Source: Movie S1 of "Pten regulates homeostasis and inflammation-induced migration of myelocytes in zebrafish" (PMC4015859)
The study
The authors use zebrafish embryos lacking both pten genes (ptena and ptenb) and control embryos to ask what pten does in blood formation and in the response of myeloid cells to injury.

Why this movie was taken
Tails were transected near the caudal circulatory system at 84 hours post-fertilization, to cause acute injury. Filming began about 4 h later, at about 88 hours post-fertilization. The embryo carries lyz:EGFP, which labels myeloid cells green; the green signal is overlaid on a grey image of the body. This appears to be the control embryo: the caption is incomplete, but it mentions control lyz:EGFP embryos and the companion movie is the pten mutant. Single panel; the wound is towards the right side. The printed clock runs from 0 to about 29 min 30 s. Scale bar 100 µm.

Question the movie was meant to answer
Over half an hour after injury, do the EGFP-positive cells change position or shape, and if they move, in which directions relative to the wound side?

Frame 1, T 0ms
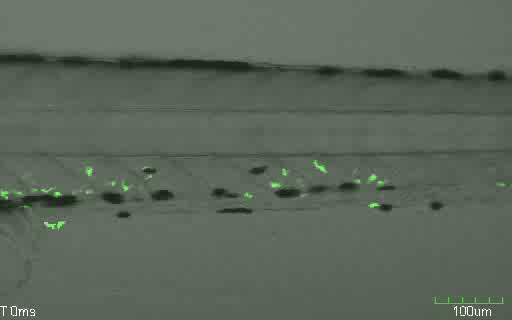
This is the tail of a living zebrafish larva, about four hours after its tip was cut. The notochord runs along the trunk as a clear rod between two fine borders, with muscle around it. Beneath it, among dark melanophores, lie the caudal vessels and the caudal haematopoietic tissue, which at this age houses and produces blood cells. The lyz promoter drives EGFP in myeloid cells: in other work it marks both macrophages and neutrophils in embryos (PMC1877083) and is used mainly to follow neutrophils in wounded larvae (PMC5498597).

In other wound studies, damaged tissue releases hydrogen peroxide (PMC3401556) and chemokines, and neutrophils crawl toward them by building PIP3 and actin at their leading edge; many later crawl away again. Pten removes PIP3, so this apparent control shows how the cells behave with pten intact, the baseline for the mutant.

At this moment the labelled cells are mostly spread along the ventral tissue, densest toward the head, with only one near the wound-side edge of the field. A few lie in the ventral tissue outside the main band. Some are compact, while one beneath the notochord is stretched and irregular, a shape that suggests crawling. The cut itself is not evident here, so cells already gathered there cannot be judged, and a still frame cannot reveal direction.

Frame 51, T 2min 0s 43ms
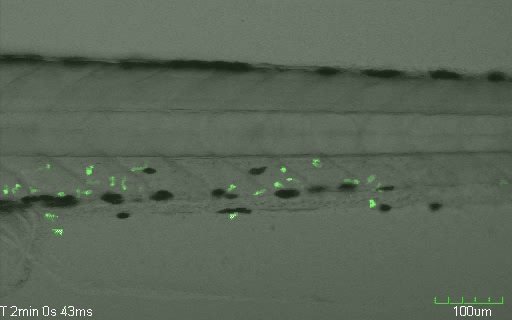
The myeloid cells are crawling and reshaping, but not as one stream toward the wound. Melanophores and notochord stay put, so this is cell movement rather than a shifting tail. Ventral to the main band near the head end, a joined pair separates across the body axis, each part moving about 10-15 µm. They are probably two touching cells, since two minutes is short for a division. Near mid-field, one cell advances about 15 µm toward the wound side, while another beside a melanophore stretches headward.

These speeds, about 5-8 µm/min, fit the amoeboid crawling of neutrophils elsewhere, driven by actin protrusion in front and myosin contraction behind. The stretched cell beneath the notochord draws in and becomes compact, as if retracting its protrusions. Signals newly visible beside mid-field melanophores probably come from cells emerging from behind pigment or into focus. Mixed directions could mean weak guidance, random patrolling or departure from the wound; this interval cannot decide.

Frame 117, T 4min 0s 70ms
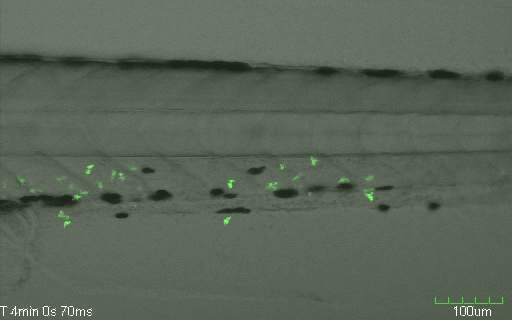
The myeloid cells keep crawling, and several now advance toward the wound side, although the population still does not move as one. The two cells ventral to the main band near the head end each travel about 15-20 µm woundward and draw close again. Parting and regrouping supports two motile cells rather than a division. A cell along the nearby melanophores and another at mid-field also shift woundward by about 20 µm.

Others disagree: the isolated ventral mid-field cell forks, then moves about 10 µm headward, and a pair in the main band shifts dorsally. In other work, neutrophils sample rival protrusions before one wins, so the fork may be a change of direction. The bright cell nearest the wound stretches dorsally with little woundward progress.

The faint signal at the wound-side edge disappears, and another shows briefly along the dorsal edge; both may be cells passing through focus. Weak guidance on top of individual wandering is plausible, but four minutes cannot establish it.

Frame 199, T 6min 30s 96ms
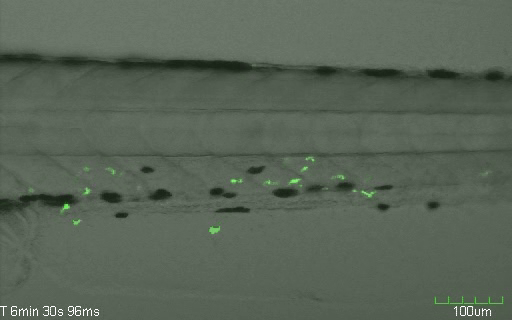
The myeloid cells still crawl individually, and their directions now diverge more clearly. The isolated ventral cell travels steadily about 20-25 µm headward and ventrally into the fin fold, then ends broad and compact. Its continued course supports the earlier fork as a turn. Near the head end, the neighbouring pair parts again: one cell elongates along the body axis and advances about 15 µm woundward, while its partner moves dorsally toward the main band.

At mid-field beneath the notochord, two cells that had met now part: one runs about 30 µm woundward over the large melanophore, at roughly 12 µm/min, while the other stays behind and brightens. This is the longest run of the interval, and it is toward the wound. The bright cell nearest the wound instead changes its dorsal stretch for an axial one with a headward extension, yet its body barely moves. It probably repolarises, forming a new actin-rich front as the old protrusion retracts.

Many signals near the head end dim or disappear, but without a visible procession woundward, this looks more like loss of focus than emigration. A faint cell reappears near the wound-side edge. With pten apparently intact, cells turn readily, and any shared wound bias remains weak.

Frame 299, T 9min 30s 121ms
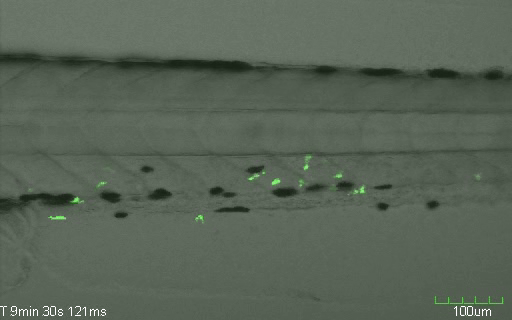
The myeloid cells keep making separate choices, and the two cells nearest the wound now shift slightly away from it. The bright one moves only about 8 µm headward: its headward tip holds its place while the woundward end draws in over about 1.5 minutes, and a new dorsal fork follows. So the rear has been pulled toward the headward extension, which supports the earlier reading of repolarisation without showing a real run. The faint cell near the wound-side edge also moves about 10 µm headward.

Other cells go woundward. Near the head end, one pair member advances about 20 µm along the melanophores while its partner stretches and crawls about 30 µm headward; a neighbour moves about 25 µm woundward and dorsally. At mid-field, one cell branches into a T shape, then settles beneath a melanophore, about 25 µm woundward.

The isolated ventral cell continues headward but turns dorsally, back toward the ventral tissue, at about 9 µm/min. In other fish wounds, neutrophils disperse from the injury within hours, a spread better described as undirected wandering than as being driven away (PMC3413999), and these short headward moves could equally be wandering.

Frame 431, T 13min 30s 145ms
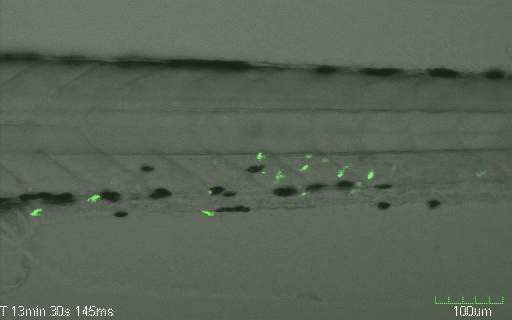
The myeloid cells keep polarising and turning independently, and several headward drifts reverse. The bright cell nearest the wound abandons its headward course and crawls about 25-30 µm dorsally and woundward, mostly within the first 2.5 minutes, then pauses. A dim signal stays behind, so the earlier bright patch may have been two touching cells. The isolated ventral cell stalls, rounds up and forks, then stretches and moves about 15 µm woundward. Both turns weaken departure from the wound as an explanation for their earlier drift.

Near the head end, the cell along the melanophores extends a long woundward process, then draws in its rear, gaining about 25 µm. This is a crawling cycle, probably actin protrusion followed by myosin-driven rear contraction. Its former partner instead travels about 30 µm headward, while a mid-field cell climbs dorsally past a melanophore to the notochord border. So these apparently pten-intact cells move and repolarise readily, but any shared guidance remains weak.

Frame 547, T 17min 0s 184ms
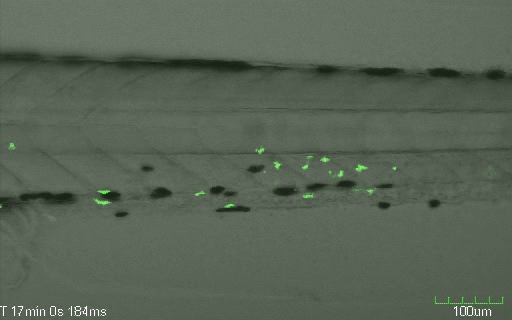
The myeloid cells now show more woundward turns, but individual reversals still break up any shared advance. The isolated ventral cell pauses, then crawls about 30 µm woundward and dorsally onto a melanophore, mostly in the last 1.5 minutes. The far ventral cell near the head end, last seen moving headward, turns woundward about 20 µm and fades, probably leaving focus. The dim cell left near the wound-side bright cell brightens, elongates and advances about 20 µm woundward, which supports two touching cells.

The bright cell itself spreads and slips about 15 µm back headward and dorsally, and a mid-field cell emerges from a melanophore's edge, also heading headward. Near the head end, the cell along the melanophores forks around a pigment cell, leaving two signals on its dorsal and ventral sides. These may be rival protrusions joined behind the pigment, or two cells.

With pten apparently intact, polarity forms and dissolves within minutes, probably as PIP3-rich fronts compete; a weak woundward cue remains possible.

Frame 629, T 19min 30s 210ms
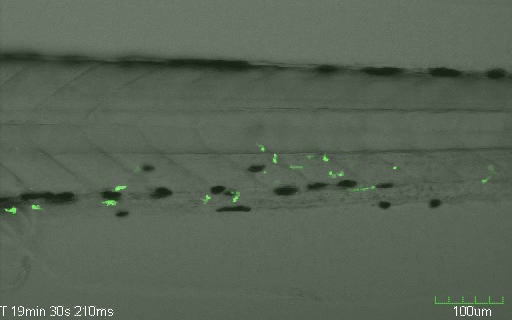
The myeloid cells still follow individual routes, but the pair at the head-end pigment cell now separates. The dorsal one stretches along the melanophore and glides about 25 µm woundward, mostly in the last 1.5 minutes, while the ventral one gains only about 10 µm. That independence favours two cells over rival protrusions of one.

Another cell enters from the head side and crawls about 15 µm woundward. The far ventral cell that had dimmed does the opposite: it moves about 25 µm headward and dorsally, then sharpens. The isolated ventral cell leaves its melanophore, branching as it climbs dorsally and slightly woundward.

Nearer the wound, the bright cell elongates, shifts headward and dorsally, and fades within about two minutes, probably leaving focus. Its former neighbour shows as two signals about 30 µm apart along the axis, which then join as a thin strand about 40 µm long with little net advance: either one cell squeezing along a tissue boundary or two cells end to end. At the wound-side edge, the faint cell seems to send out a brighter process headward and ventrally. So woundward movement is commoner near the head end here, but reversals still argue against strong shared guidance.

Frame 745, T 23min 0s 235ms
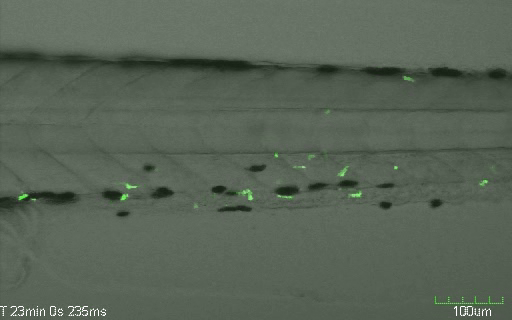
The myeloid cells near the head end now share a clearer woundward heading, while some at mid-field crawl the other way and those nearer the wound mostly change shape. The cell that entered from the head side turns dorsally and reaches the main melanophore band, gaining about 15-20 µm woundward; its neighbour stretches, then shrinks to a trace, probably slipping behind pigment. At the next pigment cell, the dorsal cell extends a thin woundward process, while the ventral one rounds the melanophore mostly in the last minute.

At mid-field, the isolated ventral cell makes little headway, then stretches woundward in the last minute and meets a cell crawling headward, so the fork they form is probably two cells in contact. Another slides about 20 µm headward beneath the next pigment cell, and a further one drifts headward and fades.

The strand draws in its woundward end and becomes a broader, branched body, probably through myosin-driven retraction if it is one cell. At the wound-side edge, the bright process comes away from the faint cell, stretches headward and shortens again, so two cells probably lay together there. Several small signals beneath the notochord barely move, suggesting resting cells.

New signals at the dorsal notochord border and beneath the dorsal pigment probably mark cells entering focus, showing that myeloid cells are not confined to ventral tissue. Any woundward bias here remains local.

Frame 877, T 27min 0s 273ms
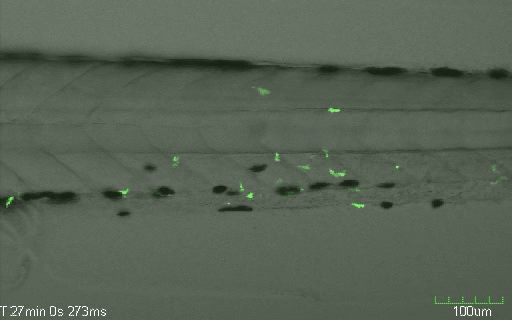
The myeloid cells still choose individual routes, but woundward runs are now more widespread, at the head end, at mid-field, dorsally and nearest the wound. The ventral member of the pair at the head-end pigment cell stretches out and travels about 50-55 µm woundward, reaching the next melanophore and almost vanishing there. That is faster than most earlier moves and confirms two cells, since its dorsal partner stays behind and draws in. A cell in the dorsal muscle glides about 35 µm woundward, mostly in the last minute. At the wound-side edge, the brighter cell advances about 20 µm the same way while dimming, and its faint neighbour stays put.

The branched signal beside mid-field pigment separates into two: one cell continues about 25 µm woundward and is lost at the next pigment cell, the other stays. So that fork was two touching cells.

Others disagree: the cell at the head-side edge reverses by about 20 µm, and the branched cell left from the strand drops about 20 µm headward and ventrally to the fin-fold border, then turns woundward along it.

Several cells beneath the notochord only reshape in place. Probably a weak wound cue biases some motile cells while others stay resident.

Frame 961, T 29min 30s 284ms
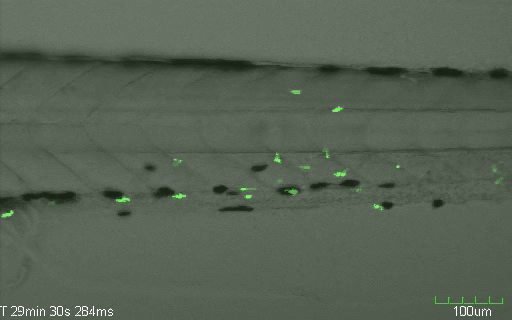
The myeloid cells end the half hour still crawling individually, with the longest runs again toward the wound. The dorsal muscle cell keeps its heading throughout, gaining about 45-50 µm at nearly 20 µm/min, which suggests one stable front. The cell along the fin-fold border first branches, then draws in and advances about 30 µm woundward to a melanophore, probably settling on one protrusion. A cell emerges on the woundward side of the melanophore where one had almost vanished; it is probably the same cell, hidden by pigment.

Others disagree: the head-side edge cell moves about 20 µm ventrally, its neighbour slips around its pigment cell, and one mid-field cell swings from dorsoventral to axial within 30 seconds. Several cells beneath the notochord hardly travel, though two change shape.

In this apparent control, myeloid cells thus readily crawl and repolarise, and some make woundward headway while others make none. Because woundward runs appeared in earlier intervals too, this looks like a weak, lasting bias rather than a late switch. With the cut unseen, arrival and departure there remain untested; pten's contribution needs the mutant comparison.

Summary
Myeloid cells in this injured tail, about 88 hours after fertilization, crawl as separate amoeboid cells. In other work, wound signals bias actin-rich fronts, myosin retracts the rear, and Pten limits the PIP3 that supports those fronts. None of these molecules is seen here.

At the start, labelled cells lie mostly in ventral tissue beneath the notochord. By 2-4 min travelling cells commonly move at 5-10 µm/min in mixed directions, while many others barely travel. Woundward runs occur throughout: one mid-field cell gains about 30 µm by 6.5 min, and one head-end cell works about 90 µm along the melanophore band between about 5 and 24 min, apart from uncertain identity where it forks around pigment. Others go their own way: one cell enters the fin fold by 6.5 min, turns back, and is moving woundward by 13.5 min. Between 23 and 29.5 min the fastest runs are a ventral one of about 50-55 µm and a dorsal muscle cell at nearly 20 µm/min, both woundward. Several cells beneath the notochord only reshape.

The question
Yes, the EGFP-positive cells change both position and shape. They stretch, fork, round up and turn within minutes. Directions are mixed, but with a weak net bias toward the wound: tracked cells average about 1 µm/min woundward (95% range 0.2-1.9), with no clear difference between the first and second half. Of 48 track segments, 14 gain more than 15 µm woundward, 6 go as far headward and 28 do neither. In other fish, neutrophils away from the wound drift toward it at 0.1-0.95 µm/min from 4 hours after transection (PMC3413999). The 0, 6.5 and 13.5 min frames show the fin-fold excursion; the 23 and 29.5 min frames show the late runs. No procession or clear accumulation appears at the wound-side edge.

The same tracking of the companion mutant movie finds no clear drift (0.15 µm/min, range -0.2 to 0.5), with most cells staying near their start. That fits a role for pten, but it is one embryo each, the mutant field is more crowded, and tracks are broken. The cut is not evident, and cells leave focus or pass behind pigment.

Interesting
1. Some cells travel while others beneath the notochord reshape nearly in place. These could be different cell types, or one type in different states. The difference in behaviour is fairly certain, its cause is not. Imaging lyz:EGFP with a macrophage marker such as mpeg1, and tracking in 3D, would separate these.

2. Several cells pause, bend around or reappear beside melanophores. Pigment cells may act as obstacles or supports, or may simply hide cells and make pauses look common. Confidence is low. Tracking in pigment-deficient larvae, compared with randomized paths, would test it.

3. The dorsal muscle cell outruns most ventral cells and holds its heading while they turn. Tissue architecture may favour persistent crawling, or this cell may sense a stronger cue. The run is visible, but one cell supports only a weak inference. Tracking many dorsal and ventral cells in cut and uncut larvae, with a PIP3 reporter, would show whether location or injury sets persistence.

